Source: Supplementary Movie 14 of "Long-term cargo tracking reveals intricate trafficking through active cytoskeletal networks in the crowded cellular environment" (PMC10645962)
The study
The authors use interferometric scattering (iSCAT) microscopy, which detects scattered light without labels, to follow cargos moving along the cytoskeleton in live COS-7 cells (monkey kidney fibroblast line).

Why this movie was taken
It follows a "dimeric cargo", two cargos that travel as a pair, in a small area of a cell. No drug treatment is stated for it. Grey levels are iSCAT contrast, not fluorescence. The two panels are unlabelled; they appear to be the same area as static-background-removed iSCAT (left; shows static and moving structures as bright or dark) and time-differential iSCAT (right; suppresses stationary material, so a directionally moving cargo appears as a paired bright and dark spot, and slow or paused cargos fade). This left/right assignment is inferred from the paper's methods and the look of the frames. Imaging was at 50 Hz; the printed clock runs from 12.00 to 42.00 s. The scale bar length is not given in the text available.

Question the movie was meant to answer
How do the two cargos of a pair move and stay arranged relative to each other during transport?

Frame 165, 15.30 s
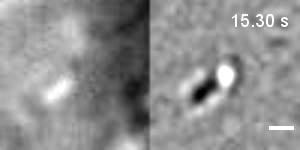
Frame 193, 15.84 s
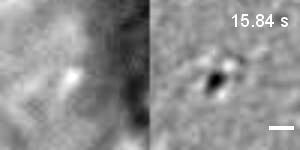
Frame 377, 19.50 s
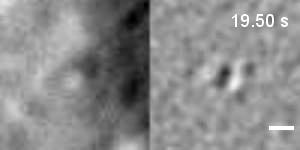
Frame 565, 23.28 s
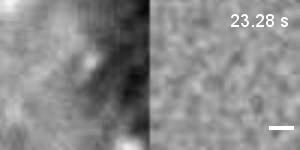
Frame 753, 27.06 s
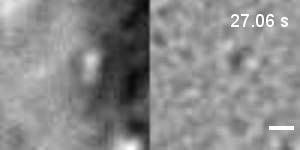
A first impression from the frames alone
Pair returns to its exact original parking site after an excursion of over twenty seconds. Seen in frames: a compact bright body is parked until about 14.8 s. After the outward run, the long hold and the return run, a bright body stands at almost the same spot at 38.46-38.58 s, pauses and then leaves the patch. Established knowledge: cargos bearing both kinesin and dynein can reverse along one microtubule. Inference: the return to a specific place, with another pause there, suggests a local docking or trapping feature as well as a shared track. Identity is less secure across the faint period at 16.7-18.5 s.

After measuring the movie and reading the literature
Cargo pair slows again near where it parked
In one event, a pair of cell cargos parked at a spot, went away for about 24 seconds, came back along nearly the same path and slowed for about half a second within roughly 30-110 nanometres of that spot, which a shared track and chance stopping could explain without a special docking site.

This is one revisit by one cargo pair in one COS-7 cell. The tests that would show a docking site, labelled microtubules, motor inhibition and many revisits, cannot be run here. The chance test that could be run does not exclude coincidence.

A bright body is parked at (27,127) from 12.0 s and leaves at about 14.75 s. It stops at several places, reverses, halts briefly at (86,58), and runs back at roughly 0.7-1.2 um/s. Between 38.5 and 39.1 s it slows to about a tenth of that speed. With the background corrected, it stays near (22,128) in 11 of 11 frames. The distance from the old site depends on method: about 3-8 px after correction, 10.5 px in the raw fit. That is roughly 25-110 nm, so 'near' is justified and 'exact' is not. Another bright body had appeared at (14,140) three seconds earlier; it biases the raw fit and may have slowed the pair.

Identity is good but not perfect. Linking worked in all 391 frames tested, yet the body becomes faint and jumps around 17-18 s, and the linking had no false-link control.

Does this need a docking site? A cargo returning along one track must pass its old stop. Random stops put at least one of two return stops within 6-11 px of it with p 0.14-0.31, and put both return stops this near some earlier stop with p 0.15-0.39. Against a special site, the stop at (61,86) was passed at speed on the return. For it, two of two return stops lie near earlier ones. I withdraw one earlier argument: a second cargo following about one second behind is lost before it reaches the site.

The paper already plots this trajectory. Supplementary Fig. 19a shows the early dwell and the return path crossing it; the text describes only the U-turn. For another pair the authors report that it retraced its path and stopped again at a visible obstacle, and Movies 8 and 10 fit that.

Fixed pause sites are known: microtubule intersections (PMC5482975), actin patches (PMC6669925) and microtubule ends (PMC7873188). What remains new is one more revisit, at a site with no identified structure.

Seen: same-route return and slowing near the old site. Inferred: one shared track and motor reversal. Untested: any docking or trap. I put an ordinary revisit at about 72%.

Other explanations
1) Docking or trapping feature at the old site (crossing, microtubule end, actin patch, tether). For: two of two return stops near outbound stops; offset about 3-8 px after background correction. Against: second slowing only about 0.6 s against >=2.7 s; outbound stop (61,86) was passed on return at about 85 px/s; a brief slowing at 38.1-38.3 s at (47-53,90-94) is near no outbound stop fitted (by eye); chance p up to 0.39. About 18%.
2) The new body at (14,140), not the old site, caused the slowing. For: present from 35 s. Against: the pair slows about 10-18 px short of it. Counted inside the best explanation, about a third of its weight.
3) Returning body is a different cargo. For: faint period and jumps around 17-18 s and 20.6 s; a second body on the same track at 38.4-39.5 s. Against: 391 of 391 frames linked, and the authors tracked it as one dimer. About 7%.
4) Registration or display artefact: drift at most 2.3 px, no spliced frames. About 3%.

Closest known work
Nearest: PMC10645962 (opened, source): another pair retraces its path and stops twice at one visible obstacle. What is left as new: one further revisit, in this movie, at a site with no identified structure. PMC5482975 (opened): endolysosomes pass, pause, switch or reverse at microtubule intersections, pauses about 6 s; a fixed-site mechanism, no same-cargo revisit in the passages read. PMC6669925 (opened): lysosomes and peroxisomes stall at dendritic actin patches. PMC7873188 (opened): vesicles pause at fixed microtubule ends in both directions, passing about 73% of the time; excludes sites with a stalled vesicle, the confusion met here. PMC10662051 (abstract only): vesicles with dynein and kinesin show runs, pauses, reversals.

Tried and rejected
Single-seed Gaussian following lost the return after 38.3 s and locked onto background near (30,103); discarded. Separate pre- and post-return backgrounds disagreed late in the slow phase; an interpolated background was then used. I first thought that the following cargo passed the site without stopping; a check loses it before the site, so that argument is withdrawn. Phase-correlation drift is weak on changing cytoplasm and used only as a bound. Departure from the site and the rear cargo were not tracked. A title search for the known intersection paper did not return it.

